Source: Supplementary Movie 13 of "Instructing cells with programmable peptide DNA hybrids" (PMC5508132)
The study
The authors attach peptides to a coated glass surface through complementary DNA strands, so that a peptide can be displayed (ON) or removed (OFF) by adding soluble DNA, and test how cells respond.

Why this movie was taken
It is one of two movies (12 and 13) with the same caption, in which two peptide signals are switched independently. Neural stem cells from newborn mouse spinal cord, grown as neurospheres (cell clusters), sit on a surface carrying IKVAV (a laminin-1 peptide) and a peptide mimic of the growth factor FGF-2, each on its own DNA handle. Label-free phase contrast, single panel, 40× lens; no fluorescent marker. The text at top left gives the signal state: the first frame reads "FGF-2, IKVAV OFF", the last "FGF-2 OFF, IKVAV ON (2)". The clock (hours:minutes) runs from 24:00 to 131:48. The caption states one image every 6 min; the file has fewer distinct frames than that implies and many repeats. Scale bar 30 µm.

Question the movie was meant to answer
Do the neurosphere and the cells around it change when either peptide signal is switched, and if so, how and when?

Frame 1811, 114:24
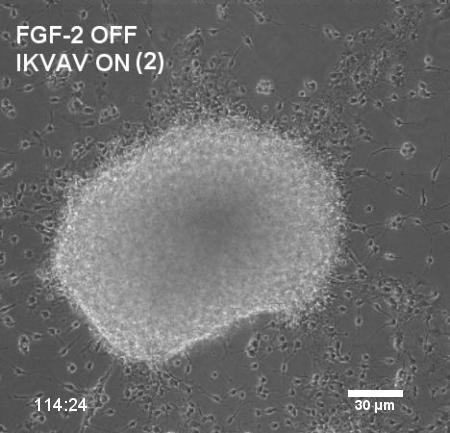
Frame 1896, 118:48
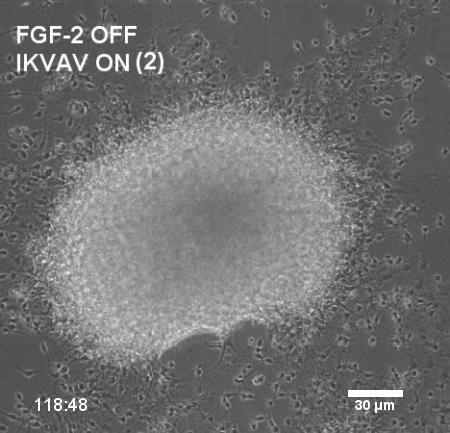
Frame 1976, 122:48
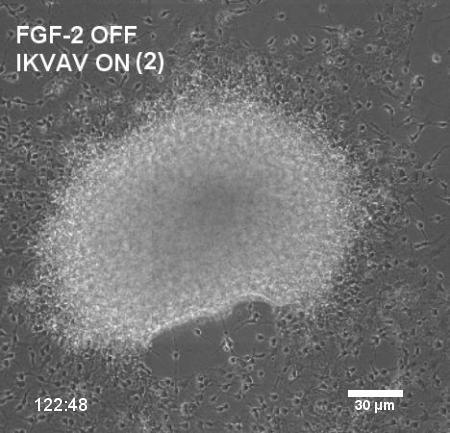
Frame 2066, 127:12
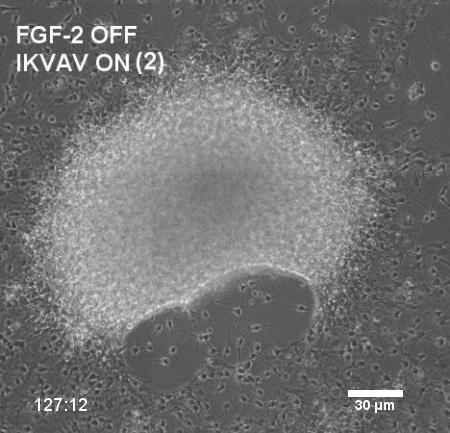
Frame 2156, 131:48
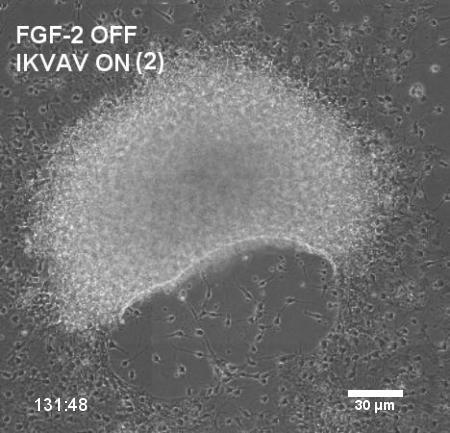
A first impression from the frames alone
The neurosphere polarises and translocates under one signal state with no applied gradient. Seen: from 118:48 to 131:48 the upper fringe advances while the smooth underside retreats. The centre shifts about 25 µm while the footprint grows only about 4%, and outlying clumps stay nearly fixed. The phase-dark core also shifts toward the advancing side, which fits movement of the bulk rather than only edge remodelling. Established: cohesive clusters can migrate collectively when traction and contractility are unequal around their edge. Inference: a late-wetting, contractile underside and an earlier-wetting upper side break the symmetry, so the tissue hauls itself like a very large crawling cell. A local difference in peptide coating is an alternative.

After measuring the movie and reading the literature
A neurosphere slides sideways as a clearing opens
In one movie, a cluster of neural stem cells whose surface signals had been switched first spread and then slid sideways as one body while a smooth-rimmed clearing opened behind it; a second cluster in a companion movie did so more weakly and in another direction, and what drives it was not tested.

No test of mechanism could be run: the files hold no force, label or coating map. What can be said is how the mass moved.

The first reader saw a neurosphere move as a whole, and it does. Between 119 and 132 h the outline's centre shifts 25 µm upward while area grows 4-6%. The inside moves too: phase texture shifts 19 µm, 25 of 25 followed patches upward, and the dark core moves 20 µm. About three quarters of the shift is therefore bulk movement in the focused layer. Just before the switch the same measurement gives 0.4 µm, and the field edges show no matching drift.

Two details change the story. Movement begins earlier than stated: about six hours after IKVAV is restored and FGF-2 removed, the cluster spreads, mainly upward, with its lower edge still, and its centre already moves 10 µm. The lower edge retreats only from about 119-120 h. And the smooth underside is one wall of a lobed clearing in the outgrown layer, with single cells inside.

Movie 12's sphere moves down and right, 9 and 6 µm, with 20 of 20 patches downward, from clearings at its top. So the clearing is at the rear in 2 of 2 spheres, and chamber-wide flow or tilt is unlikely.

Several measurements go against a strong reading. In both spheres movement began before the main clearing grew, so the clearing may be a result. In Movie 10 a sphere with no clearing in view shifted 12.6 µm while IKVAV was OFF and 7.7 µm in five hours around the next switch, though drift was not checked there. The Movie 13 sphere itself had shifted 4.8 and 3.6 µm earlier, while shrinking. Displacement is thus not special to this signal state. Movie 10 later shifted toward its late-spreading side, which contradicts the reader's rule that the late side becomes the rear.

My best reading, about 45%, is asymmetric respreading that sets direction, followed by dewetting of the trailing edge. Uneven coating or leftovers from earlier cycles remain a real rival; theory gives no net displacement on a uniform substrate. Both peptides were switched together, so neither can be credited.

The paper reports only cells migrating out. Fig. 4h shows fixed images of this sequence; Supplementary Fig. 13 shows shifted outlines on FGF-2 alone. The nearest paper I opened shows holes growing by active dewetting in smooth muscle sheets. Running aggregates are the title subject of PMC6304987, which I could not open. What remains is a neural, ligand-switched example in two spheres.

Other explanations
1. Local difference in peptide/DNA coating, or in matrix and cells left by earlier outgrowth (30%). For: no density map; the surface was occupied and vacated over several cycles; cells from the upper streams dispersed just before upward spreading; in theory a uniform substrate gives no net displacement. Against: single cells persist and crawl in the clearing, so it is not bare. Not excluded; compatible with the favoured reading.
2. Neighbouring layer or clumps pull the mass (15%). For: other masses lie near Movie 12's sphere; displacement also occurs without a clearing in Movie 10. Against: peripheral texture in Movie 13 hardly moves.
3. Stage drift, tilt, flow or stitching (under 5% for Movie 13). Against: field edges nearly fixed, still preceding state, different direction in Movie 12. Not checked for Movie 10.
4. Edge remodelling only, still core (under 5%). Against: interior patches and dark core move. Caveat: texture shows the focused layer, not tracked nuclei through the thickness.
5. FGF-2 removal as the specific cause: cannot tell. Both signals changed together at 106:24, and Movie 10 is one sphere.

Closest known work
Nearest paper opened: PMC10008632 (smooth muscle sheets). Same: contractility opens a hole in a cell layer, tissue retracts, modelled as active dewetting. Different: muscle, clusters form from a sheet, no ligand switch. Left as new: a neural cluster translating with a clearing at its rear after a ligand switch, 2 spheres.
PMC8786814 (collective durotaxis theory, opened). Same: one edge wets and the other dewets, giving net displacement. Different: requires a gradient; uniform substrate gives none.
PMC11285874 (confined aggregates, opened): spreading with inward bulk flow; no net running seen in the passages read.
PMC6304987 (Beaune 2018, spontaneous migration of cellular aggregates, giant keratocytes to running spheroids): tried, not available; known here only by title in a reference list. By title it covers the main phenomenon, so it limits novelty.
PMC6753015 (active wetting of epithelial tissues): tried, not available.
PMC10557225 (enteric neurospheres with motile ganglia): title and opening only, not opened; possible close neural neighbour.

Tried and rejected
Drift and stitching for Movie 13. Edge-only change as sufficient. Late-wetting side as a general rear. The clearing as sole driver: movement precedes its growth in 2 of 2 and occurs without one in Movie 10. Background patch-following as a drift test failed on crawling cells. Clearing area by low texture is rough and undercounts in Movie 12, so no rate was fitted. Several searches returned unrelated papers.

